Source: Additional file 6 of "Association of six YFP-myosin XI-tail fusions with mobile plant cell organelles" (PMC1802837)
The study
The authors replace the motor and neck (IQ) domains of six Arabidopsis class XI myosins with yellow fluorescent protein (YFP), leaving the coiled-coil and the rest of the tail, and express these fusions transiently in plant cells to see where the tails go and how the labelled material behaves.

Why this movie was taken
It is the time series for one fusion, YFP::myosin XI-17-tail (At XI-K), in Arabidopsis thaliana leaf. Leaves were bombarded with DNA-coated tungsten particles, and epidermal cells were imaged live 24 h later on a confocal microscope (63x water objective). Yellow is the YFP fusion protein; the fusion has no motor domain of its own. There is a single panel, and no other marker is named in the caption. The movie has 50 frames and is played at 16 times real speed; the frame interval is not stated, and no clock or scale bar is visible in the frames seen.

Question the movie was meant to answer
Where in the cell is the YFP-tail signal, and how does it behave over time?

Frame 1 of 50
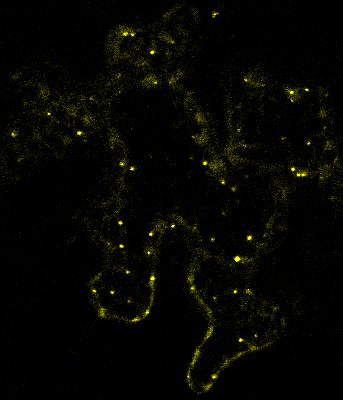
The cell is a lobed leaf pavement cell, in which a large central vacuole normally presses the cytoplasm into a thin layer against the wall. The YFP-tail outlines two of its lobes as a narrow rim, while the unlabelled interior is probably vacuole. Through this layer run actin filaments, along which class XI myosins carry organelles: the motor domain walks on actin using ATP, the neck acts as lever arm, the coiled coil pairs two heavy chains, and the globular tail helps choose the cargo. In other work, XI-K is a major contributor to organelle movement and streaming.

This fusion keeps the coiled coil and tail but cannot walk, so it asks where the tail alone can dock. Any directed travel would have to come from elsewhere, such as native myosins on the same cargo, a native heavy chain paired with the fusion, or streaming.

At the start, the tail is split between a faint, uneven pool, probably cytosolic, and many discrete bright puncta along the cortex and across the lobes. The tail is therefore concentrated on small structures, plausibly organelles or vesicles, although aggregates of overexpressed protein would look similar. Without an organelle marker their identity stays open, and one frame cannot show whether they move.

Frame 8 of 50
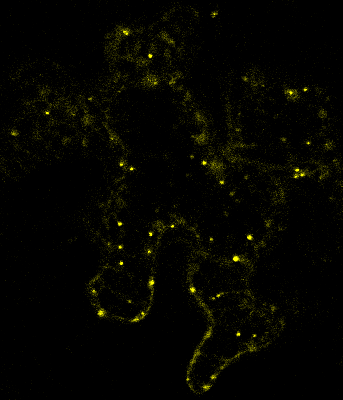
Most of the tail-bearing structures are held nearly in place, while a few make short, independent moves; about five in six of the puncta that can be followed end within roughly their own width of where they began. The fastest crosses the left lobe in about four frames: it jumps beside a faint, stationary punctum, leaves it in a new direction and seems to join a patch on the outer rim, which brightens as it arrives. In the right lobe, another moves quickly at first toward a dimmer punctum, then slows and halts beside it. Near the left lobe's base one creeps toward the cell body. Because neighbours travel in different directions, or not at all, bulk streaming is a poor explanation. Brief engagement with actin through native myosins is plausible, as is movement of the underlying cytoplasm.

Puncta also meet: two on the right lobe's cortex converge into one brighter spot, and a pair in the upper lobe becomes one. This could be docking, fusion, aggregation or mere overlap. The widespread stalling probably reflects tethering; in other work, overexpressed XI-K tails diminish Golgi and peroxisome movement, probably by dominant interference [PMC4033215], but no untransformed control is visible here.

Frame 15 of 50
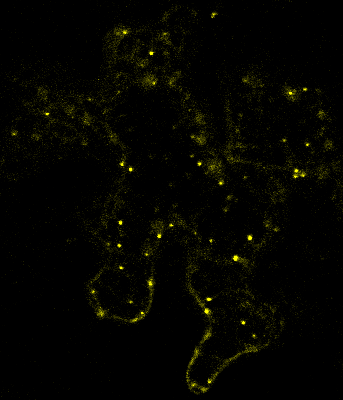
A few tail-bearing structures now show stop-and-go travel, while most stay tethered. The clearest is a bright punctum on the inner flank of the right lobe: it creeps at first, then runs along the cortical cytoplasm toward the lobe tip and slows again. Between the lobes, another punctum sits still, jumps a short way and stops. Such pause-run-pause behaviour fits intermittent engagement with actin, probably through native myosins, better than diffusion, though local cytoplasmic flow could also carry them.

Directions conflict even within one lobe: as the cortical punctum heads tipward, one deeper in the right lobe drifts, then speeds up, toward the cell body. That further weakens uniform streaming.

A close pair in the right lobe draws together into one elongated spot, shifts toward the cortex and stalls. The running punctum passes close by without merging, so proximity alone does not make these structures coalesce. The tail's split between puncta and diffuse pool looks unchanged.

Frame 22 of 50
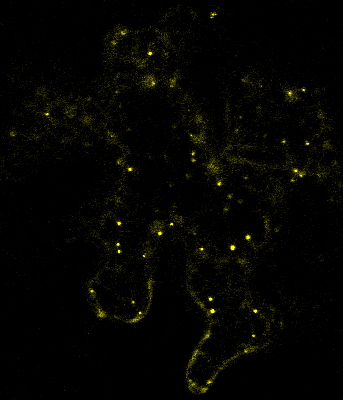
Individual tail-bearing structures are starting and stopping on their own schedules. In the left lobe, one punctum creeps, then runs toward the cell body and halts beside a stationary neighbour; the two stay distinct, so meeting again does not mean merging. The brightest punctum, nearly still until now, leaves the dim patch beside it and speeds up toward the cell body. Meanwhile a fainter one close by moves the opposite way, toward the cortex of the indentation. Such opposed motion over a short distance argues against shared flow and fits native motors pulling separate cargoes along differently oriented actin, though no actin is labelled.

The earlier cortical runner has stalled and shifted slightly inward, while the deeper right-lobe punctum jumps forward, then settles. Loss of a bright spot from the left lobe's rim is probably movement out of the optical section. Most other puncta remain tethered, and the diffuse cortical pool persists, so the tail shows no obvious redistribution.

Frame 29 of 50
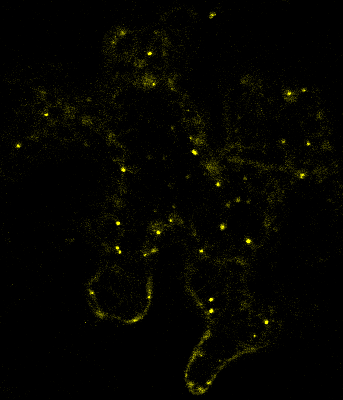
Among the few tail-bearing structures that still travel, one now changes course mid-run. The brightest punctum, at the base of the right lobe, closes on its neighbour until they sit almost side by side. It then turns away, runs into the cell body and stalls, while the neighbour edges slightly the opposite way. The two stay separate, so this was a passing contact. A sharp turn with a stop fits native myosins switching between actin tracks, though a local eddy of cytoplasm could also do it.

In the left lobe, an interior punctum creeps to the inner flank's cortex, edging toward the cell body as it goes, as a nearby rim punctum slips toward the lobe tip. Another in the right lobe creeps steadily toward the outer flank.

Elsewhere, a pair in the cell body draws into one elongated spot and a small cluster in the right-hand arm condenses into one; fusion, clumping and overlap remain possible. Most puncta stay tethered, and the diffuse cortical pool persists.

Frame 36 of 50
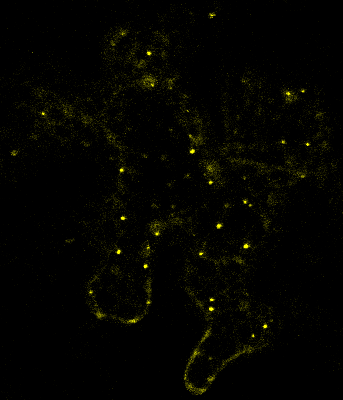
Two tail-bearing structures on the left lobe's inner flank meet and then part. They draw side by side, then one heads toward the lobe tip in steps and brightens, while its fainter partner barely moves, then edges toward the cell body. Farther along the same flank, the punctum that had just reached the cortex while heading toward the cell body turns back a short way tipward and stops. Such a reversal could mean opposed actin tracks or slack in a tether, and drift in the cytoplasm would look similar.

Stop-and-go behaviour persists elsewhere: the punctum below the dense patch in the cell body waits, jumps once and stops, and a faint one in the cell body above the right lobe abruptly closes on its neighbour but stays distinct. At the left lobe's base, a close pair becomes one spot that looks elongated for several frames before rounding up. The earlier cell-body pair is now a single spot about as bright as both together, so two structures probably lie together there. The right-hand arm's condensed spot briefly appears double as it dims, so its "merger" was perhaps only overlap, though focus drift could explain the dimming.

Most puncta remain tethered. The diffuse signal holds at the lobe tips but has thinned along the right lobe's inner flank and in the upper lobe, which fits a slowly shifting optical section better than tail leaving the cytosol everywhere.

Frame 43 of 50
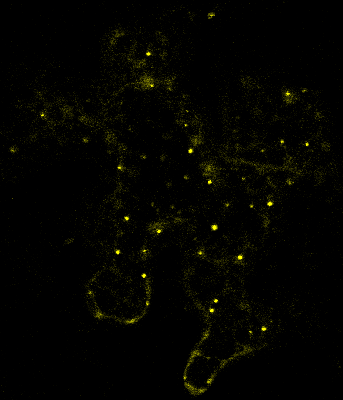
Native transport still seems to move single tail-bearing structures past their neighbours without joining them. In the cell body above the right lobe, a bright punctum closes on a faint one until they look like one elongated spot, passes it, then runs toward the cell's outer margin. The faint one barely moves and stays distinct, so transient overlap can account for some apparent mergers. The two puncta on the right lobe's cortex likewise draw close and then part.

Runs remain brief. At the right lobe's base, the former neighbour of the brightest punctum creeps, jumps toward the lobe and halts on the faint cytoplasmic band beside which the brightest punctum first sat, staying there for the rest of the interval. Two structures stalling at one place suggest a local tether, perhaps cytoplasm gathered around an organelle, though the motor may simply have let go there. On the left lobe's inner flank, the tipward runner makes one quick step and then stalls, while its faint partner shifts by less than its own width.

Most other puncta stay put, and the diffuse pool persists, most clearly at the lobe tips.

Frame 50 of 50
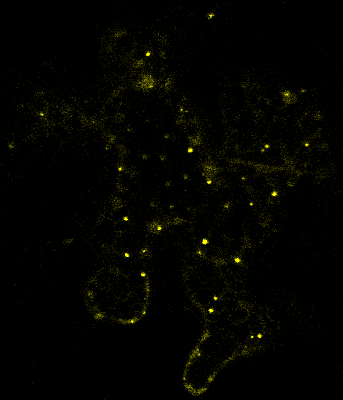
A few single tail-bearing structures are still making their own moves as the series ends. The brightest punctum creeps, then jumps toward a dimmer one at the right lobe's base. Meanwhile one near the cell's outer margin makes a separate small step the opposite way, and another within the right-hand arm waits, runs and slows beside a fainter, stationary neighbour. At the left lobe's base, the spot formed earlier from a close pair starts across the cytoplasm toward the inner flank and travels as one, so that union outlasted chance overlap; fusion, docking or clumping could each hold it. The unmatched starts and headings again favour local motor engagement over shared flow.

Two puncta near the right lobe's outer flank drift tipward together while drawing closer, which could be local cytoplasmic movement; they stay distinct.

Most puncta remain tethered, so over the series the tail marks discrete structures that mostly wait and occasionally run. Faint spots now also dot the once-empty centre of the cell, probably because the optical section has shifted toward another part of the cortex. The fusion reaches puncta without a motor of its own, perhaps by docking on cargo or by pairing with a native heavy chain already there. A marker would be needed to tell organelles from aggregates, and labelled actin or an actin inhibitor to confirm how they move.

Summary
In this leaf pavement cell, the headless myosin XI-K tail marks discrete structures that mostly wait and occasionally run. In frame 1 the tail is divided between many bright puncta and a faint pool, probably cytosolic, in thin cytoplasm around the presumed vacuole. Because the fusion cannot walk, the runs need another source: native myosins are plausible, and local cytoplasmic flow is possible.

In each seven-frame interval, about 70 to 85% of the puncta that could be followed ended within roughly their own width of where they began, and those that moved had no common direction. By frame 15, one punctum had run tipward along the right lobe's cortex while another in that lobe moved toward the cell body. The brightest punctum barely moved until about frame 17, left its patch by frame 22, and was in the cell body by frame 29, having turned on the way. Frames 36 to 50 brought further short, unmatched steps. Some puncta met and parted; others joined and stayed single, one such spot later moving as a unit. The two-pool pattern lasted to frame 50, although the diffuse signal faded in some regions. This movie shows no clock, but three sister movies from the study, also played at 16 times real speed, show 1.63 s per frame, so the series probably spans about 80 s.

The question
The movie answers this partly. It shows clearly where the signal is: in discrete puncta at the cortex and across the lobes and cell body, plus a weaker diffuse pool in the thin cytoplasm (all frames, clearest in frame 1). It also shows behaviour clearly: most puncta are stationary or creeping, and a few move in brief, stop-and-go, independently directed runs (frames 1 to 50; compare 15, 22 and 29 for the brightest punctum). It does not show what the puncta are, since no organelle marker is present and aggregates could look similar; in other work, dots of the XI-K globular tail became more numerous with stronger expression [PMC8153422]. Nor does it show what drives them, or whether the tail itself slows them, since actin and an untransformed control are missing. The study's movie of peroxisomes in tobacco, made without a myosin tail, also has many nearly still spots and a few runners, so stalling alone is not evidence of inhibition, though species and scale differ.

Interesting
1. The diffuse signal does not fade evenly between frames 1 and 50. It falls to about half in the upper lobe and left arm and to about 40% on the right lobe's inner flank, holds at that lobe's tip, and rises about 2.4-fold in the cell's centre, where faint spots appear. A slow shift or tilt of the optical section explains this better than uniform bleaching or tail leaving the cytosol. Confidence is moderate. Z-stacks over time would test it, and FRAP would measure exchange between puncta and cytosol.

2. Dim rounded patches persist in the cell body, at the upper lobe's neck and at the right lobe's base, some with puncta beside or within them. The brightest punctum sat beside the right-lobe patch until about frame 17, and another halted there at frame 38, so such patches may tether puncta. They may be cytoplasm gathered around plastids or other organelles. The repeated stalling is clear, the identity a guess. Chlorophyll autofluorescence and ER, Golgi and peroxisome markers would help.

3. One punctum can switch from long stalling to running, as the brightest did between frames 15 and 29, so immobility is not a fixed property of the structure. Changes in motor engagement or tether release could explain this. The switch is clear, its cause uncertain. Tracking with labelled actin, latrunculin treatment and *xi-k* mutants would test it, ideally across expression levels.

4. Some meetings last. The cell-body pair stayed single from about frame 30 to the end with the signal of both, and the left-base pair, joined by frame 31, later moved as one. Docking, fusion or clumping could explain this; two-colour or photoconvertible labelling would tell them apart.

